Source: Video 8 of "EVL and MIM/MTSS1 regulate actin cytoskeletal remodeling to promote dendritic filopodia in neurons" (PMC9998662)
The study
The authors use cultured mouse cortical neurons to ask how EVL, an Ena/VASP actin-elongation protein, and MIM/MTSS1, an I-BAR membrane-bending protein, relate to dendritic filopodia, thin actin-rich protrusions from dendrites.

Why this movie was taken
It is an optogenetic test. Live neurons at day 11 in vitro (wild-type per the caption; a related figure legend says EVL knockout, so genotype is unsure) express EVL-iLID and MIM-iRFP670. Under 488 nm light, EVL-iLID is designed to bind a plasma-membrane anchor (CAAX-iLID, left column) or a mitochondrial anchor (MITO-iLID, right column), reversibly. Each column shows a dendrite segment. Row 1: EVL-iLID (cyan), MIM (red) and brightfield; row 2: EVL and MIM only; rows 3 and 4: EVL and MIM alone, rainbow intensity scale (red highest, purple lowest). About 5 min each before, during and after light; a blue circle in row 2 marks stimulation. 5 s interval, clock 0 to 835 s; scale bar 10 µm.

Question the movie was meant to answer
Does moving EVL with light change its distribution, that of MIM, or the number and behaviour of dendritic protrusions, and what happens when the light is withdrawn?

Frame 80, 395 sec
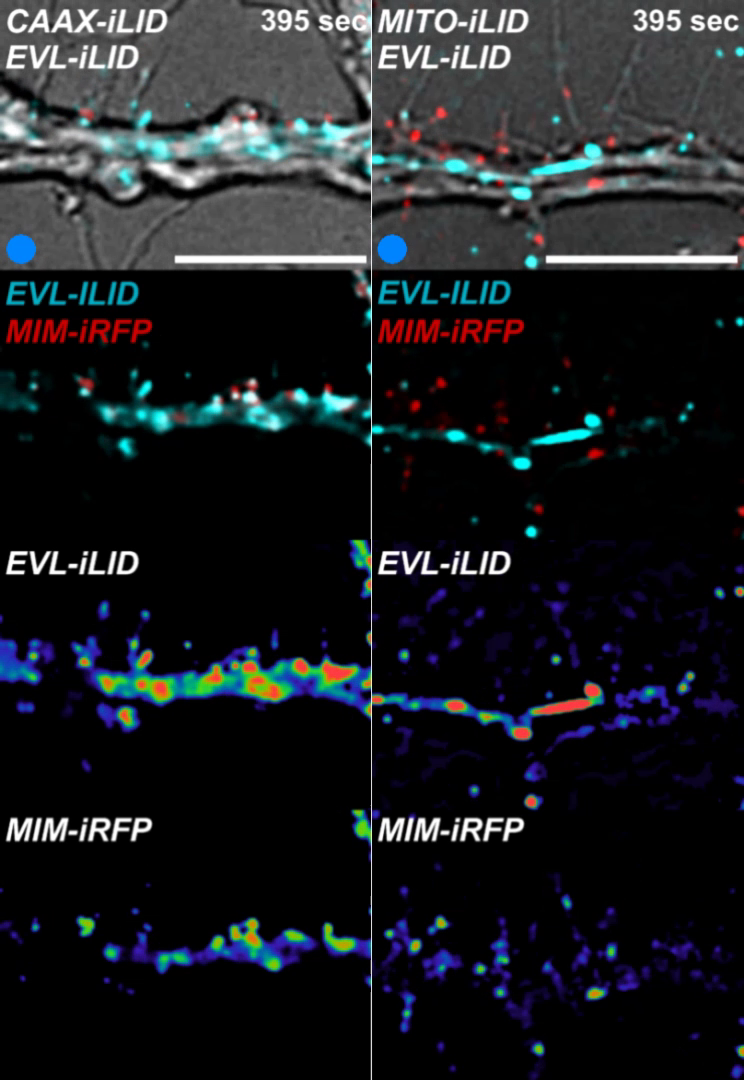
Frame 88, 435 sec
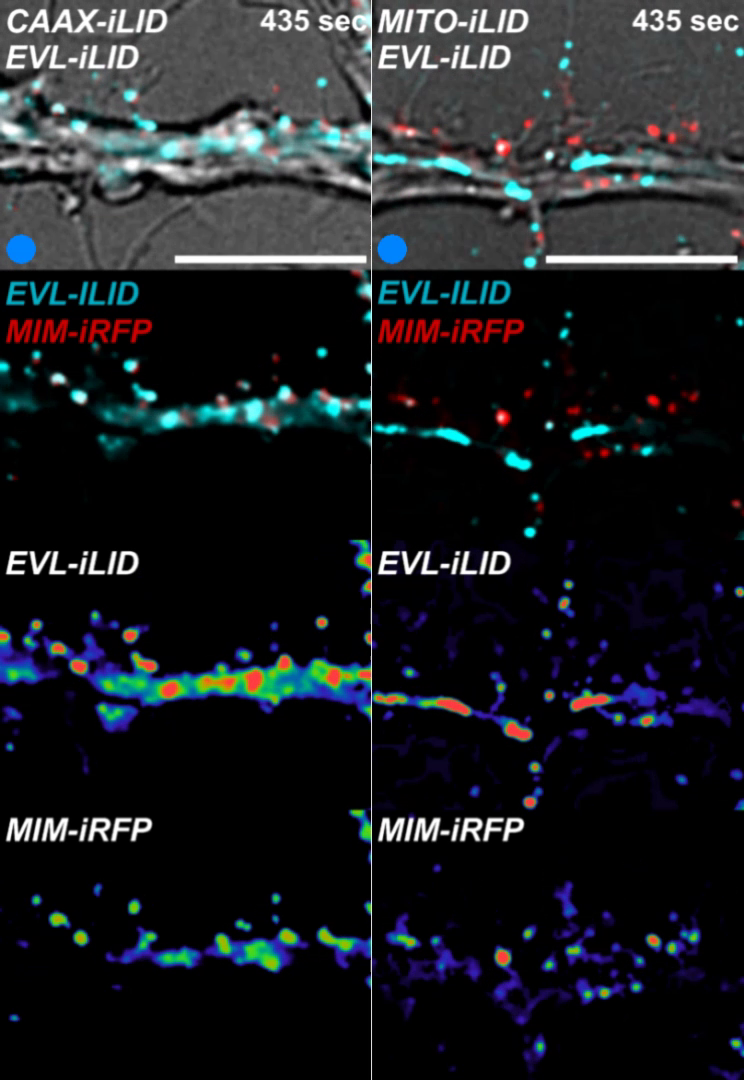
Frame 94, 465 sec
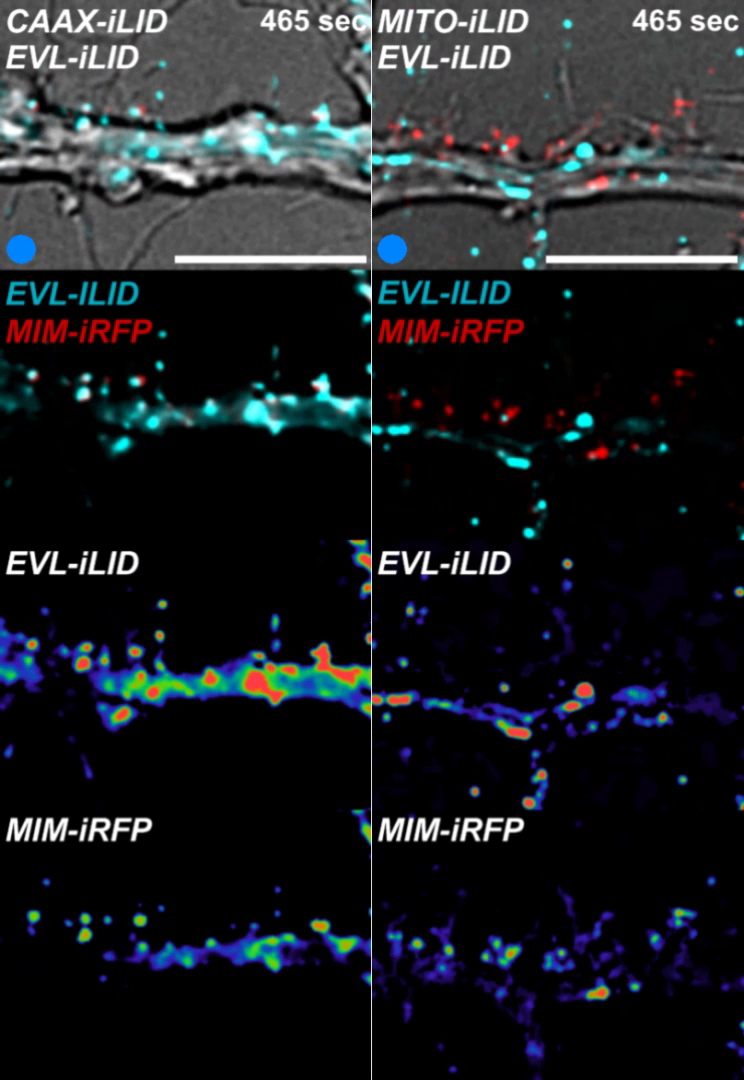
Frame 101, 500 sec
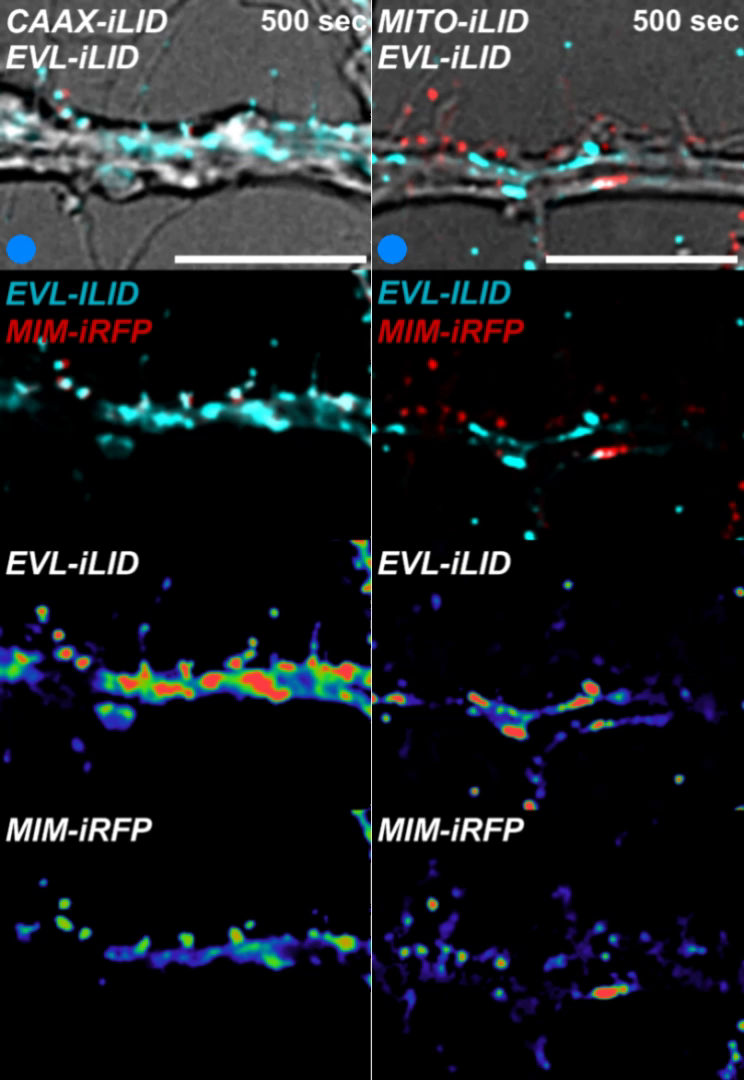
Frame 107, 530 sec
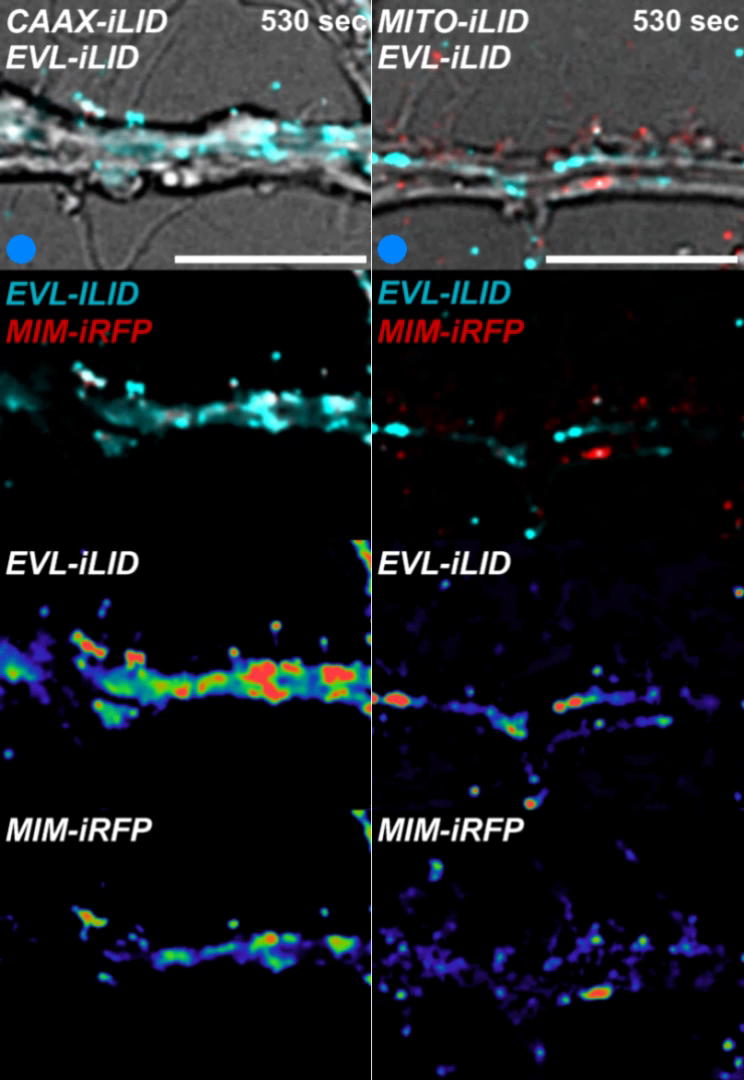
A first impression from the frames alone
Long protrusions become few while EVL is held on mitochondrion-like rods, but short protrusions remain. Frames: about seven processes reached 3 µm around light-on, but only two or three did from about 420 s to 600 s. Short processes persisted and EVL drained from the fan. Knowledge: Ena/VASP proteins keep barbed ends elongating. Inference: in this dendrite EVL may be needed mainly to sustain length rather than to keep a stub in place. Loss over a minute or more, rather than at once, would fit gradual disassembly without elongation. The MITO brightfield also darkens and softens in part of this window, so focus is a real confound.

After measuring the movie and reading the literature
Long protrusions in one dendrite fade during EVL capture
In one of one nerve-cell branch where light pulled the actin-building protein EVL onto mitochondria, the longest hair-like protrusions in one patch folded and faded after about a minute and a half while short ones stayed, but the movie cannot show that losing EVL was the cause.

What is missing comes first. The causal claim needs a light control without EVL capture, z-stacks with a membrane marker, and more MITO dendrites. None exists in these files, so cause and mechanism are untested.

Dendritic filopodia extend when actin grows at their tips, helped by EVL. Here light draws EVL onto mitochondrion-like rods in one dendrite. Seen in 1 of 1: ridges crossing 3 µm from the margin fall from about 6-8 before light to about 2.5 late in light, below every pre-light block. Crossings near the margin persist, although the 1.5 µm class falls late. The loss is chiefly one fan (3.4 to 0.4); the right-hand zone ends near its starting value and some left-hand processes remain. The single CAAX dendrite shows no fall.

Several measurements speak against a simple reading. The fan was remodelling before light. Processes were at or near their tallest after EVL had already reached the rods. They then folded and faded along the shaft instead of shortening steadily. MIM in protrusions also halved. The surviving left process lost nearly half its contrast, and imposing that contrast loss on earlier frames reproduces over half of the fall, though it would also remove short crossings that in fact stay. Lower thresholds and linked-ridge counting shrink the effect. Recovery after light is slight in the fan at 3 µm.

Other movies give little support. In the Video 6 MITO dendrite, 2 of 5 processes lose about 0.7-0.8 µm of tip and 3 of 5 do not change. In Video 7, without any capture, a long process of an EVL+MIM dendrite is gone within 95 s.

The likeliest reading is that unstable long processes are lost by ordinary folding and retraction and, with EVL away from tips, are not replaced. The paper reports just such a fall in new protrusions for this experiment (Fig. 7R; text). Spontaneous turnover and local lift or thinning are serious rivals. A special role for EVL in sustaining length is possible but not shown.

The nearest known result is the source paper itself: FP4-MITO, EVL knockdown and knockout all shorten protrusions, and its Fig. 6D kymograph hints at an acute drop. Ena/VASP-null melanoma cells without capping protein likewise keep number but lose some length. What is left as new is a single-dendrite, minutes-scale appearance of a known effect.

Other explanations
1. Spontaneous turnover of one unstable fan (about 25%). For: remodelling before light; loss without capture of a long process in an EVL+MIM dendrite. Against: late-light counts are below every pre-light block, though those come from one dendrite over 5 min.
2. Distal shafts lifting, tilting or thinning out of view (about 20%, or a contributor). For: fading of whole shafts; surviving process loses contrast, 10.7 to 5.8; MIM in protrusions halves, as expected on leaving the TIRF field; imposed contrast loss reproduces over half of the fall. Against: uniform contrast loss or blur would also remove short crossings, which stay.
3. EVL specifically sustains length, with gradual loss from the tip (about 8%; the first reader's reading). For: 2 of 5 tips in Video 6; Fig. 6D kymograph appears to fall during light. Against: folding and fading instead of steady shortening; 3 of 5 unchanged.
4. Phototoxicity (about 2%). For: weak recovery. Against: no loss in the CAAX dendrite.

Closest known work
Nearest: PMC9998662 (source; opened in passages and figures). Same: sequestering Ena/VASP or losing EVL gives shorter, less motile protrusions with stubs left; acute MITO capture lowers motility and initiation. Left as new: only the minutes-scale drop in long processes in one dendrite and the way it looks (folding and fading).
PMC10047565 (opened in passages). B16-F1 cells lacking capping protein and all Ena/VASP keep filopodia number but are about 20% shorter. Differs: chronic knockout, melanoma, no time course.
PMC8960877 (opened in passages). Filopodia buckle and twist in many cell types, so folding needs no EVL-specific cause. Differs: no Ena/VASP manipulation.
PMC11006392 (opened in passages). Ena/TOCA-1 and filopodial protrusion; a CASIN example in which protrusion stops after TOCA-1 leaves the tip. Differs: growth cones, drug.

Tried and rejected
- Linked-ridge counting: smaller fall (4.8 to 2.85); ridges join and break, so used only for zone maxima, but it counts against a large effect.
- Video 6 lit fraction by distance: no change for MITO; this goes against a repeat, though the bands were coarse, so tips were then tracked singly. The high threshold there broke up; absolute lengths include an offset, so only changes are used.
- Global blur and uniform contrast loss as sole causes: rejected because short crossings would also go; contrast loss confined to distal shafts is not rejected.
- Edge-minimum focus measure: too noisy.
- Left zone above 3.5 µm: on-screen text, discarded.
- Video 7 was judged by eye in four frames only; its lengths were not tracked.

